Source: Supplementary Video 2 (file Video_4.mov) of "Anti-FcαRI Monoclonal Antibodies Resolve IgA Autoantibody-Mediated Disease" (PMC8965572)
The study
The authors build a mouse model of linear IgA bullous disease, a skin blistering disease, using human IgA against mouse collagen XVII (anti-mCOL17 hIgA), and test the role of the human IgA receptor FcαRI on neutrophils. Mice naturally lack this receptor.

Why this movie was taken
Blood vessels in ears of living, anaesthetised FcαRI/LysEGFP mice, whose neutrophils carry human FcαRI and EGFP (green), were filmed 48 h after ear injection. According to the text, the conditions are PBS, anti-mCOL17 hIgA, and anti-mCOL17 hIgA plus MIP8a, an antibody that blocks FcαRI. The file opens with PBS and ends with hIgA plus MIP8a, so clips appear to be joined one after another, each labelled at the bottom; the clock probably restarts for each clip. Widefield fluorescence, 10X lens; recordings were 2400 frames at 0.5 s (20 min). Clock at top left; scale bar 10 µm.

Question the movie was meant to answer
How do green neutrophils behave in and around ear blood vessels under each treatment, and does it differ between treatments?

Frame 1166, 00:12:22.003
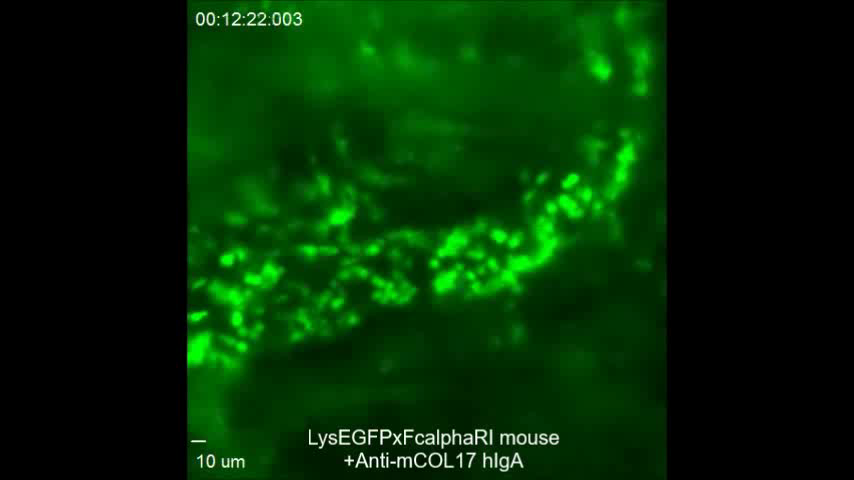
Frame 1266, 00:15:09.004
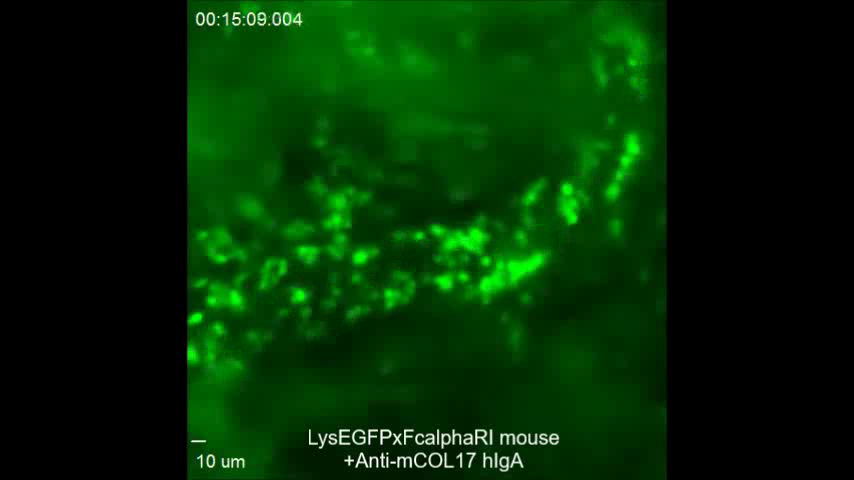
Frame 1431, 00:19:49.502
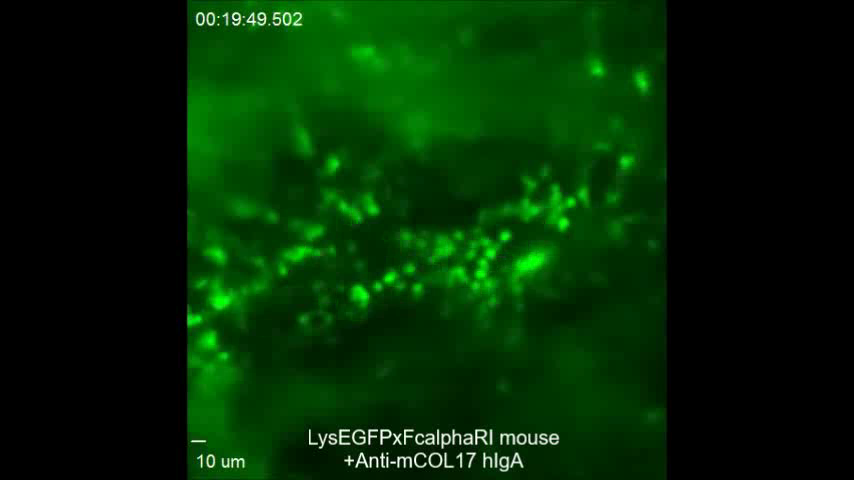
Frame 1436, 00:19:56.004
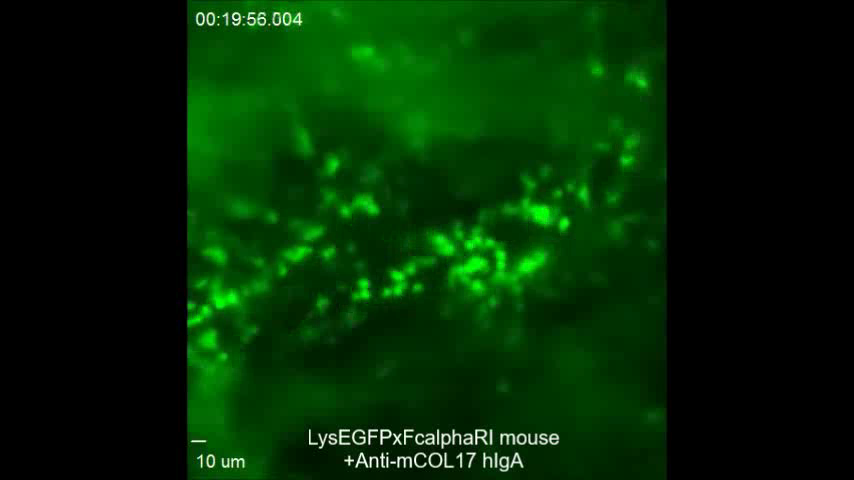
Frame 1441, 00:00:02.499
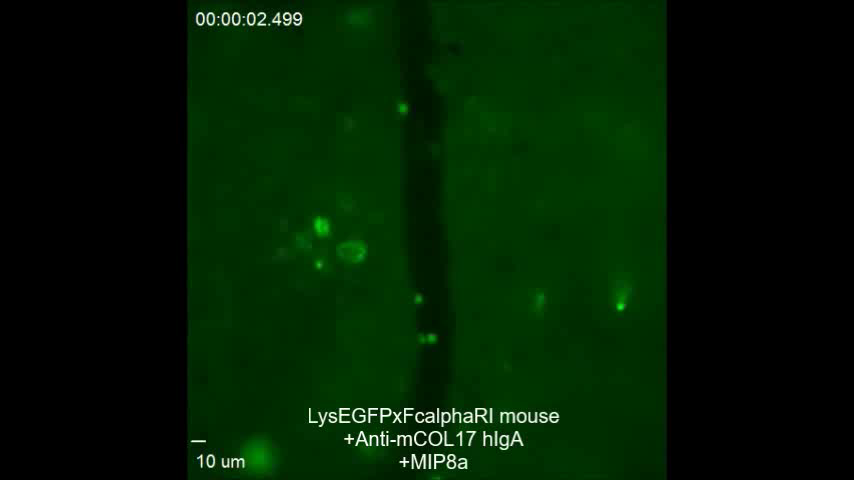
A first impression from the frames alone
Several dim bodies follow one outward track while the wall mass erodes. Seen: after the first cell leaves the outer face and stalls, a second dim body lies behind it by 15:09. By 17:36-19:56 a further dim body lies ahead of it, farther from the wall on roughly the same line, and at 19:16-19:56 several faint finger-like bodies fan out beneath the mass. Over the same minutes the mass shrinks from broad to a small remnant. Inference: part of the loss, which the notes assign to detachment into flow, may be neutrophils leaving through a shared exit and following a leader. Known: neutrophils often reuse local exit hotspots and follow earlier cells. Caution: late in this clip other objects also show faint tails in the same direction, and the focus has shifted, so blur or a small side branch could produce part of this.

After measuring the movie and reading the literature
A few neutrophils leave near one wall spot
In the IgA-treated ear, two neutrophils crawled out of the vessel at almost the same wall point, but the body farther out probably came from the side rather than behind them, and such exits are too few to explain why the clump of cells in the vessel shrinks.

Neutrophils must cross the vessel wall to enter tissue, and earlier work shows that they often reuse exits. The first reader saw dim bodies on one outward line below the bend of the IgA-treated vessel and suggested that cells followed a leader and so helped to erode the wall mass.

Two tests went against that idea. C, the body farthest out, does not come from the wall behind A. As a dim body, D, fades from A's left side, light at A's place rises from 4,866 to 6,567, then drops to 4,215 as C appears with 1,893; A stays behind. The simplest reading is that D passed A and became C, about 55%. And the bend loses about 66% of its bright area while the left vessel loses 71%. The bend's loss is worth roughly 55 cells against 3-6 bodies outside, so exit could explain about a tenth at most.

The bodies themselves are real. A leaves at about frame 929, crawls 24 µm and stalls; B appears 2-5 px from A's exit by frame 1125-1165, then bends left and fades. Thus 2 of 5 bodies share an exit and none retraces another's whole path. Drift is small, and displaced lines show nothing similar. Speeds of 4-8 µm/min fit crawling. A dim spot already lay near the line before A left, so an existing channel or deeper cells remain possible. The late fingers appear while sharpness falls and may be blur.

Along the outer wall, emerging tracks lie at the bend and at a second place where a cell moves from 6 to 24 px from the wall; none was tracked from 240 px of the straighter wall. This hints at focal exit, but the bend also holds the densest cells.

No shared track was obvious in the one distinct other movie or in the PBS and MIP8a clips, by eye only. There is no second FcαRI + IgA recording.

The paper reports extravasation and its Figure 2A arrowhead marks one body at about A's position. Figure 1 shows no intravital imaging. Hotspots are known: PMC6456621 requires three successive cells, PMC9672103 commonly sees more than three. With two clear exits, only the disease setting is new. The cause of the site and the fate of the lost mass are untested; a labelled wall, z-stacks and the 0.5 s recording are needed.

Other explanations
1. True exit hotspot: about 40%, compatible with the best explanation. For: A and B within 5 px; none tracked from 240 px of the straighter wall. Against: only 2 clear exits at the point, below the three used in PMC6456621; other bodies emerge over x 482-541; densest cells are here.
2. Leader-following: about 5%. Against: B bends off; C is ahead and probably came from D.
3. Crawling along a side branch or other existing channel: about 20%. For: dim spots near the line before A. Against: the paper's outline draws no branch there; speed is not flow.
4. Blur or ghosts: under 5% for A and C, which move 30-50 px against a steady background; about 50% for the late fingers.
5. C's identity: D passing A, about 55%; A itself moving on and leaving something behind, about 20%; a cell rising into focus, about 25%.

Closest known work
Nearest: PMC6456621 (opened, passages): two-photon imaging of mouse cremaster; a hotspot is at least three successive neutrophils at one site, 1-2 per 100 µm; hotspots lose importance once adherent neutrophils cover the wall. Same: successive exits at one wall site. Differs: TNF/CXCL2/fMLP, labelled vessel, hours. Left as new here: only the setting (48 h anti-COL17 IgA ear, heavily coated vessel), with 2 clear exits.
PMC9672103 (opened, passages): LysM-EGFP mice, exit hotspots near mast cells, commonly more than 3 consecutive cells, about 2 per 300 µm; TNF-stimulated.
PMC8437435, PMC3448630 (not opened, abstracts only): junctional protrusions; basement-membrane low expression regions and pericyte gaps as preferred exits.
PMC8965572 (source, opened): extravasation at this spot, not successive exits.

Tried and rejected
Drift and repeated frames as the cause. Shared-direction blur for A and C, not excluded for the fingers. Exit as the main cause of erosion. C as a wall follower of A. First wall-wide peak count failed at x below 340 because the traced wall missed vessel cells; it was replaced by track linking against a hand-drawn guide wall, which recovers A as positive control. That guide is wrong at the far left edge (arc 0), where vessel cells count as outside, so arc 0 was ignored; many other tracks are faint static texture. Its printout was cut at 6,000 characters, so the lower-threshold list is incomplete. Backward tracking of C and forward tracking of D jumped onto A; the flux test was added for this. No chance probability for clustering is claimed. The other movie was judged by eye only.

